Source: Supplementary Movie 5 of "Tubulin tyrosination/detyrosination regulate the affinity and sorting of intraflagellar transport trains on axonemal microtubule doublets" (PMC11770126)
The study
The authors ask how intraflagellar transport (IFT) trains are sorted on the microtubule doublets of cilia in the green alga Chlamydomonas reinhardtii. They use an assay in which a capillary pipette delivers a tiny shot of detergent (1% Igepal CA-630) to living cells lying over microtubules polymerised from purified pig brain tubulin, to dissolve the ciliary membrane and release ciliary contents.

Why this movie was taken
It is a control for that assay, using cells that carry a label on a non-IFT ciliary component instead of on an IFT train. Yellow: FMG1-B-mNeonGreen, a ciliary membrane glycoprotein. Cyan: TAMRA-labelled microtubules on the coverslip, not polarity marked. ATP and paclitaxel are in the buffer. Single-panel TIRF view, 40 ms per frame; the printed clock runs from -0.760 s to +3.520 s. Time zero is probably the detergent shot, but this is not stated. Scale bar 5 µm.

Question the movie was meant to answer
What happens to the labelled ciliary protein around the detergent shot, and how, if at all, does it interact with the microtubules?

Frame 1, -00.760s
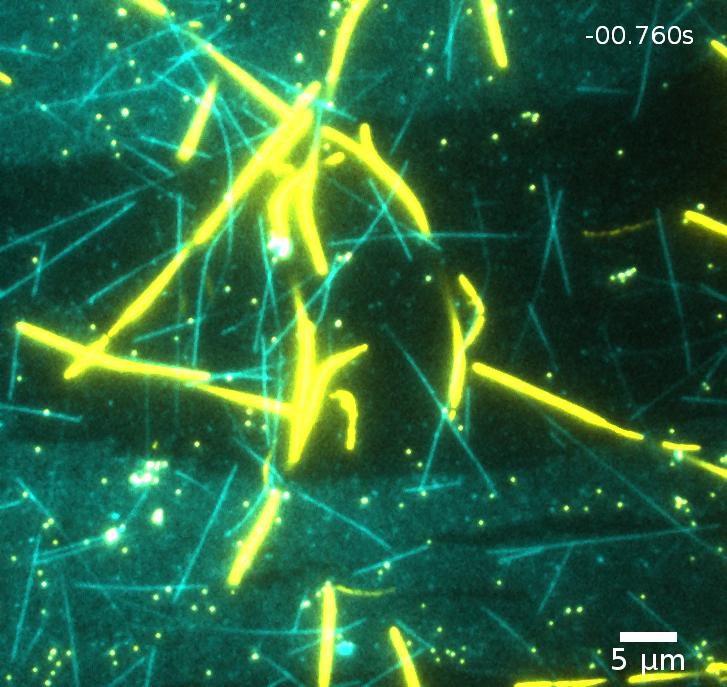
The system is the *Chlamydomonas* cilium: an axoneme of nine microtubule doublets around a central pair, wrapped in a membrane continuous with the cell's. IFT trains travel between axoneme and membrane, kinesin-2 carrying them to the tip and dynein-1b bringing them back. FMG1-B, the main glycoprotein of the ciliary surface, can adhere to glass; from other work, dynein-1b pulling through IFT trains on such anchored glycoproteins drives gliding. FMG1-B is therefore a demanding control: it belongs to the membrane, but trains can couple to it. Once detergent dissolves the membrane, does it simply disperse, or does it bind or move along the brain microtubules as a train with active motors might?

Before the probable shot, the cilia appear intact. FMG1-B labels them brightly and continuously along lengths of roughly 10 µm, as expected for protein held in an unbroken membrane, and many lie flat on the glass, crossing in a crowded cluster. Their fading ends probably rise out of the TIRF field, which also hides the cell bodies. Thin, faint strands may be membrane tethers, and scattered puncta may be shed vesicles or glycoprotein left on the glass. The microtubules run separately beneath and between the cilia, with no continuous FMG1-B coating; a few puncta overlap them, but many do not.

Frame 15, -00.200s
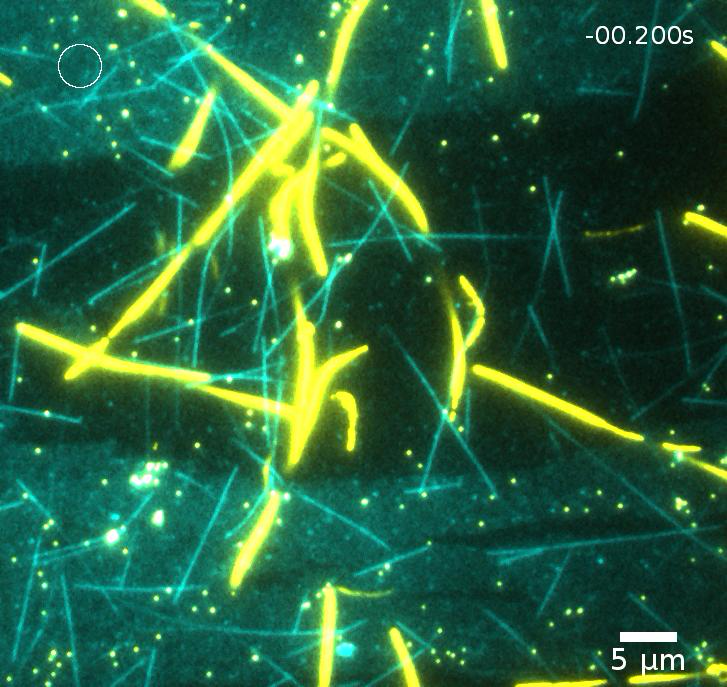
The ciliary membranes still hold FMG1-B in place, although detergent delivery has probably begun. The circle shown from -0.52 s marks the detergent shot in a companion recording; it sits in the same corner there, so here it probably flags the time of delivery rather than its location. The cilia stay bright and continuous, with no spreading haze of released protein and no new coating on the microtubules.

What moves is mechanical. The short cilium to the left of the cluster dims and shortens at its free end, then brightens and lengthens again within a few tenths of a second, and another free end below the cluster also shifts. Axonemes cannot shrink and regrow that fast, so these ends are probably swinging in and out of the TIRF field. The faint FMG1-B strands between the cilia sweep sideways without following a microtubule, which fits loose tethers or cilia held above the glass better than motor transport. The thick cilium at the right of the cluster instead creeps lengthwise toward the cluster, both ends together, at roughly 0.5 to 0.9 µm/s while puncta on the glass stay fixed. That is close to the gliding speed of intact two-ciliated cells [PMC3679542], so gliding is possible. To the left of the cluster, a loose stretch of microtubule bends into the TIRF field and then leaves it. It is already moving before the circle appears, so weak attachment explains it better than flow from the shot.

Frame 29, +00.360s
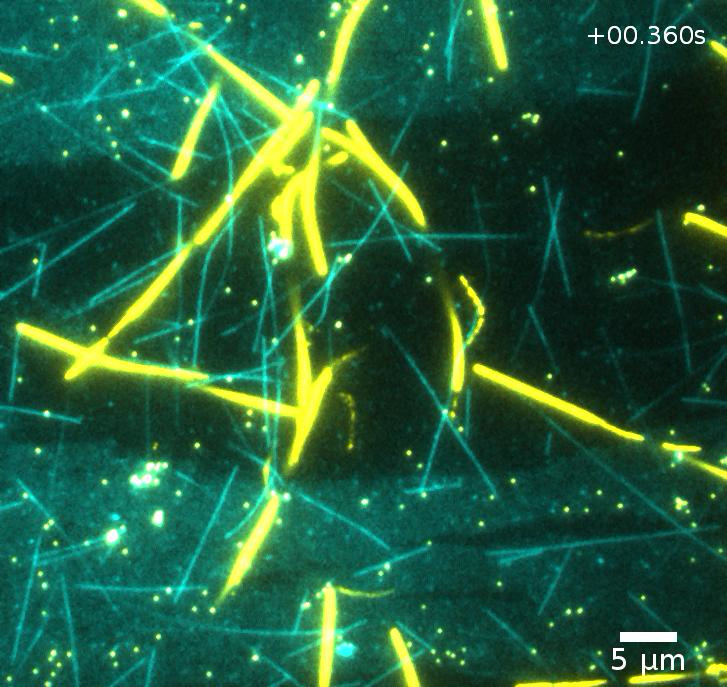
Detergent has begun to dissolve the ciliary membrane, and FMG1-B is leaving with it. The first loss comes about 0.6 s after the circle appeared, so the membranes held through most or all of the delivery period. From about +0.08 s, one arm of the forked central pair of cilia loses its label from the free end inward, retreating roughly 4 µm in 0.3 s and leaving a faint dotted trail. That is well above IFT speeds of about 3 µm/s [PMC3679542], and unlike a cilium swinging out of the TIRF field, it does not recover. A small bud on the flank of the other arm pinches into beads at about the same time. The hooked structure beside the fork turns from a continuous band into dim beads, and another hook to the right also becomes beaded, as if membrane breaks up while some glycoprotein stays stuck to glass or axoneme. Thin structures may go first because they hold less membrane.

Most cilia remain bright, and the short one left of the cluster still swings. Loss starts around the fork, so detergent probably arrives there first, although thin membranes there would give the same order. Freed FMG1-B neither coats nor visibly travels along nearby microtubules, so it is probably dispersing into solution, perhaps in detergent micelles.

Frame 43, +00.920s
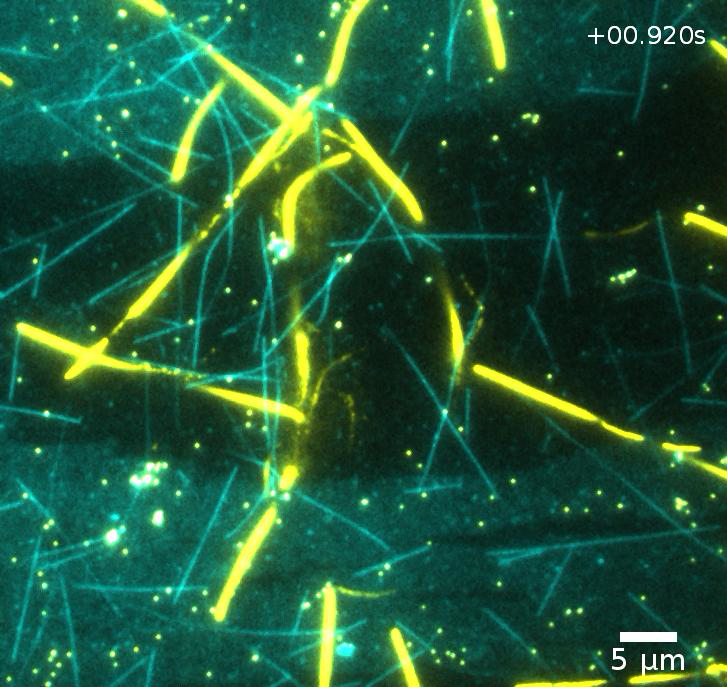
Membrane dissolution now reaches thick, bright cilia. The bright line from the cluster down to the left crossing is about 33 µm long, too long for one cilium, so it must be several cilia end to end. A gap opens from about +0.56 s at a narrow neck that was there before the shot, and the cilium above the neck breaks into FMG1-B beads. The loss may therefore start at a ciliary end rather than mid-length. A brief bright patch beside the gap is probably a swinging FMG1-B strand passing by, not the membrane swelling. Near the left crossing, the inner end of the horizontal cilium also thins to a row of beads.

The cilium hanging from the cluster is continuous at +0.68 s, beaded in its upper part at +0.72 s, a blob at +0.84 s and only haze by +0.92 s. Losing about 10 µm of label this fast fits membrane collapse, not motor transport. The forked arm's loss has run on down its stem to a blob at the lower end, and the other arm is now breaking up.

The haze is the first clear sign of FMG1-B dispersing into solution. It spreads around the lost cilia without coating the brain microtubules, which stay in place, and no FMG1-B visibly travels along them. Other cilia remain bright, so detergent probably acts unevenly.

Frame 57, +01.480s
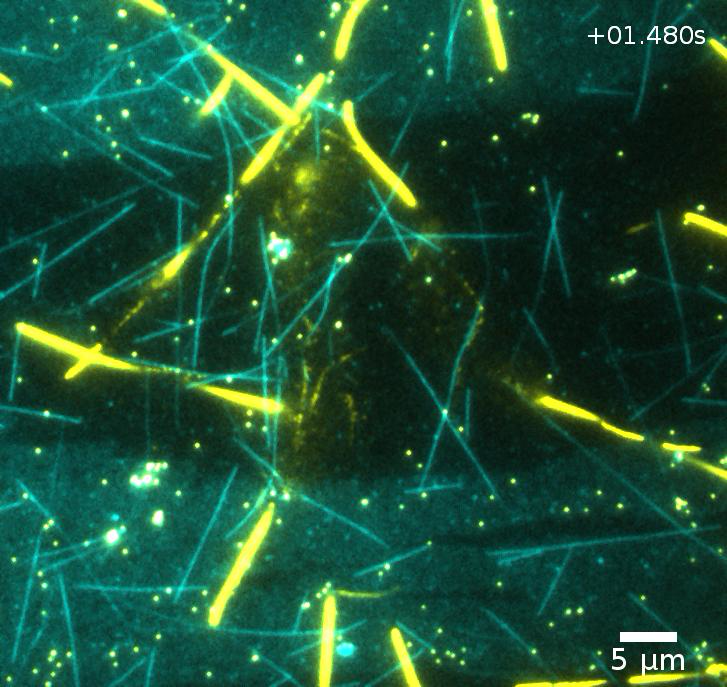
Detergent is now dissolving the ciliary membranes near the cluster in quick succession, and each gives way abruptly. The curved cilium to the right loses about 10 µm of label from its lower end between +0.88 and +1.20 s, roughly 30 µm/s. Its membrane ends as a short rod and then a blob at the upper end, which had been faint and has now come into the TIRF field. The thick hooked cilium is still continuous at +1.20 s, broken into beads by +1.28 s and mostly haze by +1.40 s. This delay then collapse suggests that detergent loads the bilayer until it fails, rather than stripping FMG1-B off gradually.

The cilium farther to the right loses about 6 µm from its near end after +1.16 s, at roughly 20 µm/s with haze at the receding edge. Both rates are far above known IFT. In the broken line on the left, a swollen remnant is left with a beaded trail, probably membrane retracting as it dissolves.

Released FMG1-B spreads across the brain microtubules without coating them, and beads overlapping a curved microtubule on the right stay put. Below the cluster, however, a bright patch on a thin strand at the tip of an intact cilium splits from about +1.1 s, and spots start moving outward along it just as the tip draws back. The strand carries no tubulin signal, so it is not one of the brain microtubules; it is probably a membrane tether.

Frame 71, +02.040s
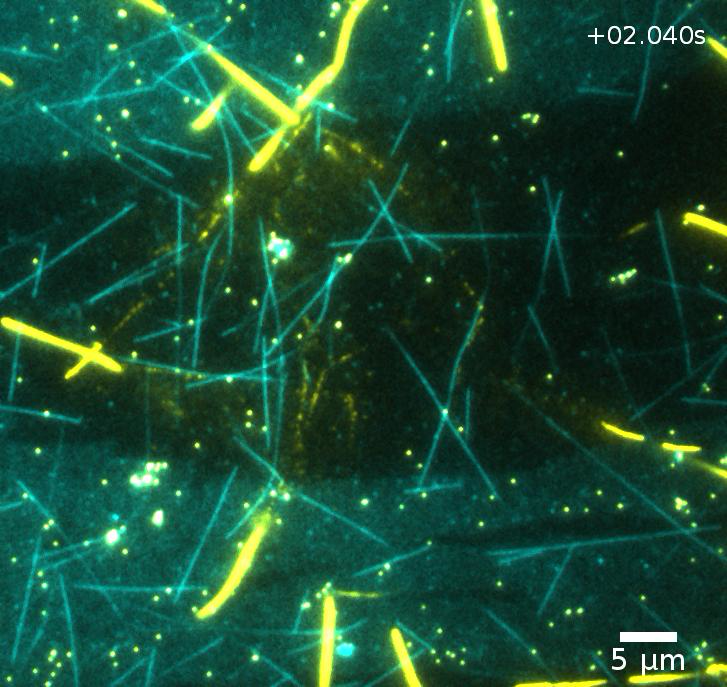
The ciliary membranes keep failing one by one, and one deforms just before it is lost. The thick cilium at the right of the cluster, which had slid about 2 µm lengthwise toward the cluster over the previous second, keeps its continuous label to +1.68 s, with haze at its lower end. It recedes from that end by +1.76 s, bunches into a short, bent rod at +1.84 s, and is an arc of beads by +1.96 s. Its membrane was probably recoiling as detergent weakened it, though axonemal bending could contribute. The swollen remnant on the left runs about 7 µm toward the cluster in 0.4 s, dimming midway, before collapsing to beads; at about 20 µm/s this fits membrane retraction. Near the left crossing, another segment shrinks to a blob, then haze, while the long cilium there starts sliding outward along its length at about 3 µm/s, both ends together.

The far-right cilium loses another 6 µm or so, but two segments beyond persist. Below the cluster, a cilium bends and blurs at its upper end, perhaps starting to dissolve.

Haze thins within a few tenths of a second, consistent with solubilised FMG1-B diffusing or being carried away. Most beads hold position, so they are probably stuck to glass or axoneme. Two spots keep moving outward along the tubulin-free strand at 1 to 2 µm/s, probably within membrane, though a thin ciliary tip carrying IFT is possible. Along the brain microtubules, FMG1-B neither forms a coat nor visibly travels.

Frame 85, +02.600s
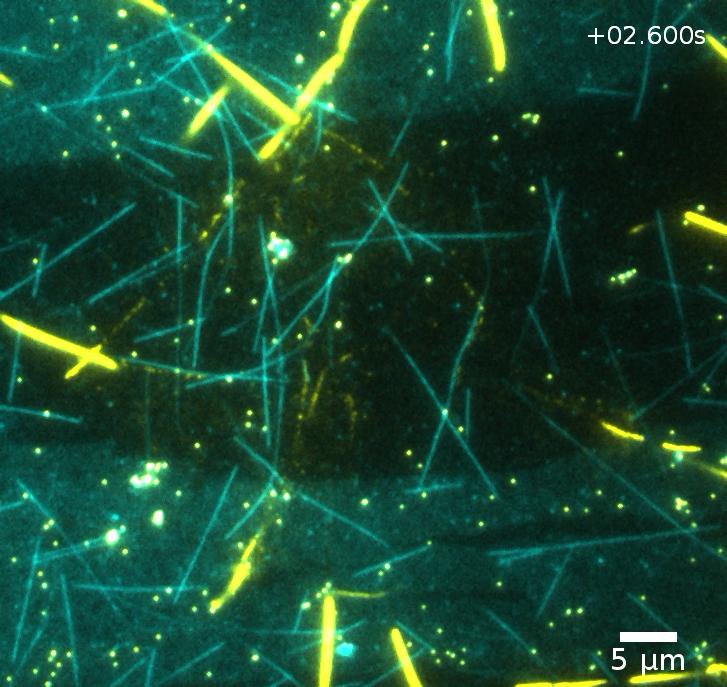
Detergent is still solubilising ciliary membrane, but here it erodes FMG1-B gradually, probably because less detergent reaches these cilia. The blurred cilium below the cluster was indeed starting to dissolve. Its label recedes from the upper end over about half a second, then becomes patchy along the remaining length by +2.52 s, leaving a ragged remnant roughly half as long with a dim trail. Axonemal movement may also contribute, because the lower end shifts inward.

The nearer far-right segment sheds a haze from about +2.1 s that lasts a few tenths of a second, but the segment survives, so leakage need not mean immediate collapse. A gap appears in the upper cluster around +2.24 s and closes by +2.60 s without beads or haze. Over the same interval, the lower end of that arm moves about 1.3 µm toward the gap, so one cilium is probably sliding lengthwise over another, at 2 to 3 µm/s, rather than rupturing.

Near the left crossing, a faint strand changes shape, then disappears; it could be loose membrane or FMG1-B on a moving, stripped axoneme. The beads beside the microtubule there stay in place. On the strand at the tip of the cilium below the cluster, the FMG1-B spots go on moving slowly outward. On the brain microtubules themselves, released FMG1-B forms no coat and shows no visible travel.

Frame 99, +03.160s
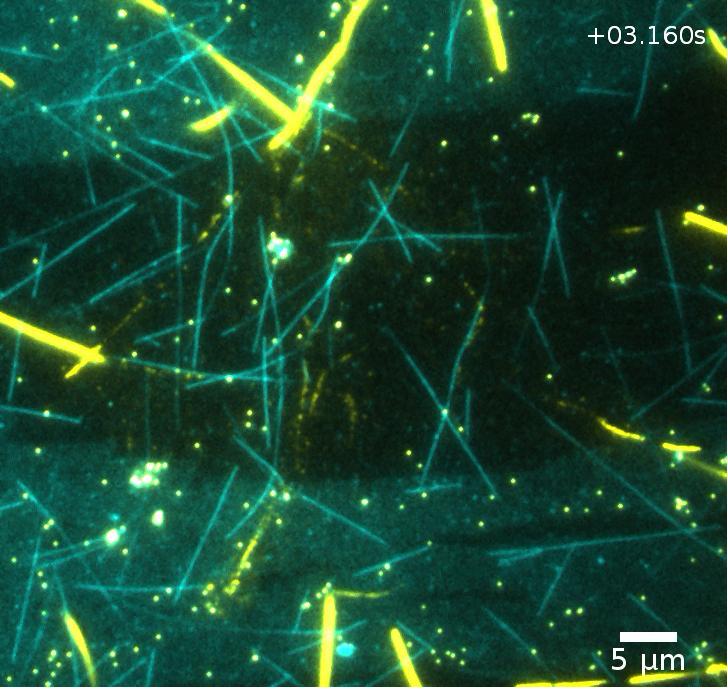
Detergent now finishes off the ragged cilium below the cluster. Its membrane first draws into a bright swelling at the lower end around +2.80 to +2.88 s, becomes a beaded clump by +2.96 s and is nearly gone by +3.08 s. Slow erosion thus ended in a quicker collapse, leaving residual FMG1-B beads along the former path.

Elsewhere, surviving cilia move with their membranes intact. The short cilium left of the cluster still swings, and a new one at lower left enters the TIRF field by +2.88 s and sweeps through roughly a right angle by +3.16 s, probably through axonemal bending or cell movement. At the left crossing, the long cilium's inner end draws back another 1 µm past a stationary short segment, without beads or haze, continuing its slide outward. The arm at the right of the cluster also keeps sliding by about 1.3 µm. Both move at roughly 2 µm/s, somewhat above the 0.9 to 1.5 µm/s reported for gliding [PMC3679542], so gliding, a moving cell body pulling on the cilium, or slow membrane retraction are all possible.

Some microtubules come into view at upper left, probably settling onto the glass. FMG1-B still neither coats nor visibly travels along the microtubules.

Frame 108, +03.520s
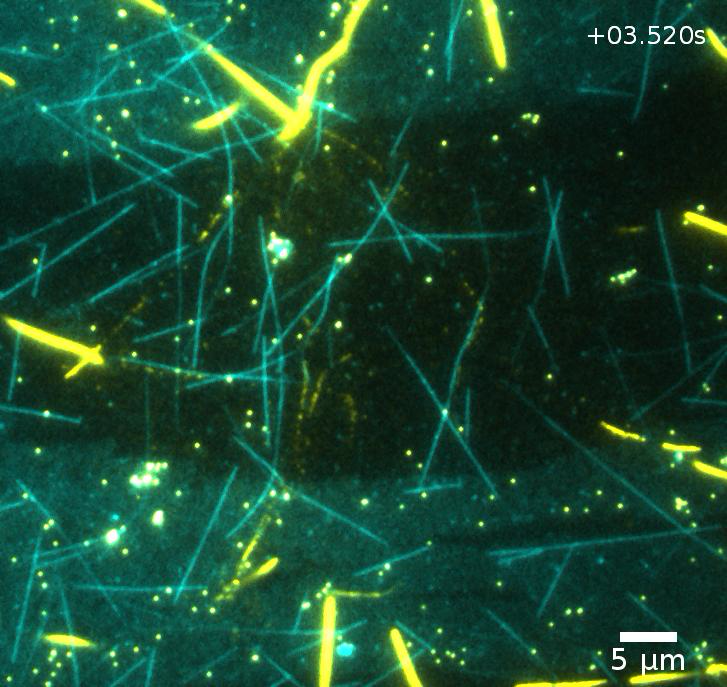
Detergent erosion has slowed, and the clearest changes now come from surviving cilia that move with their membranes intact. The lower-left cilium keeps swinging until it lies nearly horizontal by about +3.32 s. A blurred cilium appears nearby at +3.24 to +3.28 s, and by +3.36 to +3.40 s a bright segment rests beside the stripped trail. This segment is probably that cilium entering the TIRF field, rather than FMG1-B reassembling; the pair may belong to one cell.

At the cluster, the right arm's lower end recedes about 1 µm more as the arm becomes wavy. It has been sliding the same way at 2 to 3 µm/s for well over a second, so this fits continued lengthwise sliding with buckling better than sudden membrane weakening. At the left crossing the cilium's inner tip now stays put, so its earlier slide of a few micrometres has stopped; a pause is compatible with gliding and does not exclude it. The faint trail beside the far-right segment vanishes by +3.28 s, so some residue detaches or lifts off the glass.

Through the movie's end, FMG1-B disperses or remains as mostly stationary beads, without coating or visibly travelling along the brain microtubules. The only clear spots in directed motion lie on the tubulin-free strand at a ciliary tip. In this control, membrane release alone therefore produces no visible train-like transport on the microtubules.

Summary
The ciliary membrane surrounds the axoneme and holds FMG1-B along the cilium. Before time zero, FMG1-B labels the cilia brightly and continuously, some free ends swing, and one cilium creeps lengthwise toward the cluster. The circle shown from -0.52 to -0.04 s probably flags the detergent shot. Loss becomes visible from about +0.08 s, when a forked arm loses its label and hooked structures become beaded. From +0.56 to +2.0 s, membranes near the cluster fail one after another. Many recede from an end at roughly 20 to 30 µm/s, and some end as a blob or bent rod before collapsing within a few tenths of a second. FMG1-B spreads as a haze that soon thins, probably as diffusing micelles, and leaves beads along the former ciliary paths. The cilium below the cluster erodes more slowly from about +2 s and collapses around +2.9 to +3.1 s. By +3.52 s erosion has slowed, while surviving cilia still bend, swing or slide. The brain microtubules mostly persist, apart from some bending or moving relative to the glass.

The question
Detergent releases FMG1-B from many, but not all, cilia. Most of the released protein disperses and some stays behind as beads. It neither coats the microtubules nor visibly travels along them. In a companion recording, IFT46 trains run along similar microtubules for micrometres at up to about 3 µm/s; nothing comparable appears on the microtubules here. Static overlaps, such as the beads on the curved right-hand microtubule, mark where labelled structures had lain and need not mean binding. The contrast between -0.76 and +1.48 s shows release, and +2.60 to +3.52 s shows mostly stationary residue. The movie answers clearly for visible transport on microtubules, but only partly for binding: brief or single-molecule contacts could be missed. With no IFT label here, it cannot show whether trains reached these microtubules or were active.

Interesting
FMG1-B does move in one place. Two spots leave the tip of a surviving cilium from about +1.1 s and travel about 3 µm outward along a thin, tubulin-free strand at 1 to 2 µm/s. A faint spot may also run about 2 µm along the fork's stripped stem path between +1.5 and +2.4 s. The strand movement is clear and the second uncertain. Membrane flow in a tether, or FMG1-B coupled to IFT on an unlabelled axoneme, could explain them. Label IFT and axoneme as well.

Ciliary membranes often fail abruptly and then retract. Detergent may load the bilayer to a threshold, after which tension drives retraction. I am fairly confident of the collapse, less so of tension. Label lipid and axoneme together and vary detergent dose.

FMG1-B beads persist along former ciliary paths, including the forked pair's, to +3.52 s. Persistence is clear, but the anchor is not: they could be glass-bound glycoprotein, detergent-resistant membrane or protein held on axonemes. Compare passivated with adhesive glass, and add an axonemal label.

Survival does not simply follow thickness. Thin structures near the fork fail early, yet the thin far-right segments outlast the thick cilium that ended beside them. Loss broadly spreads outward from the fork, so local detergent dose probably dominates, though these segments may be separate or differently composed membranes. Confidence is moderate. Map delivery with a dye in the pipette and relate survival time to local exposure and cilium identity.

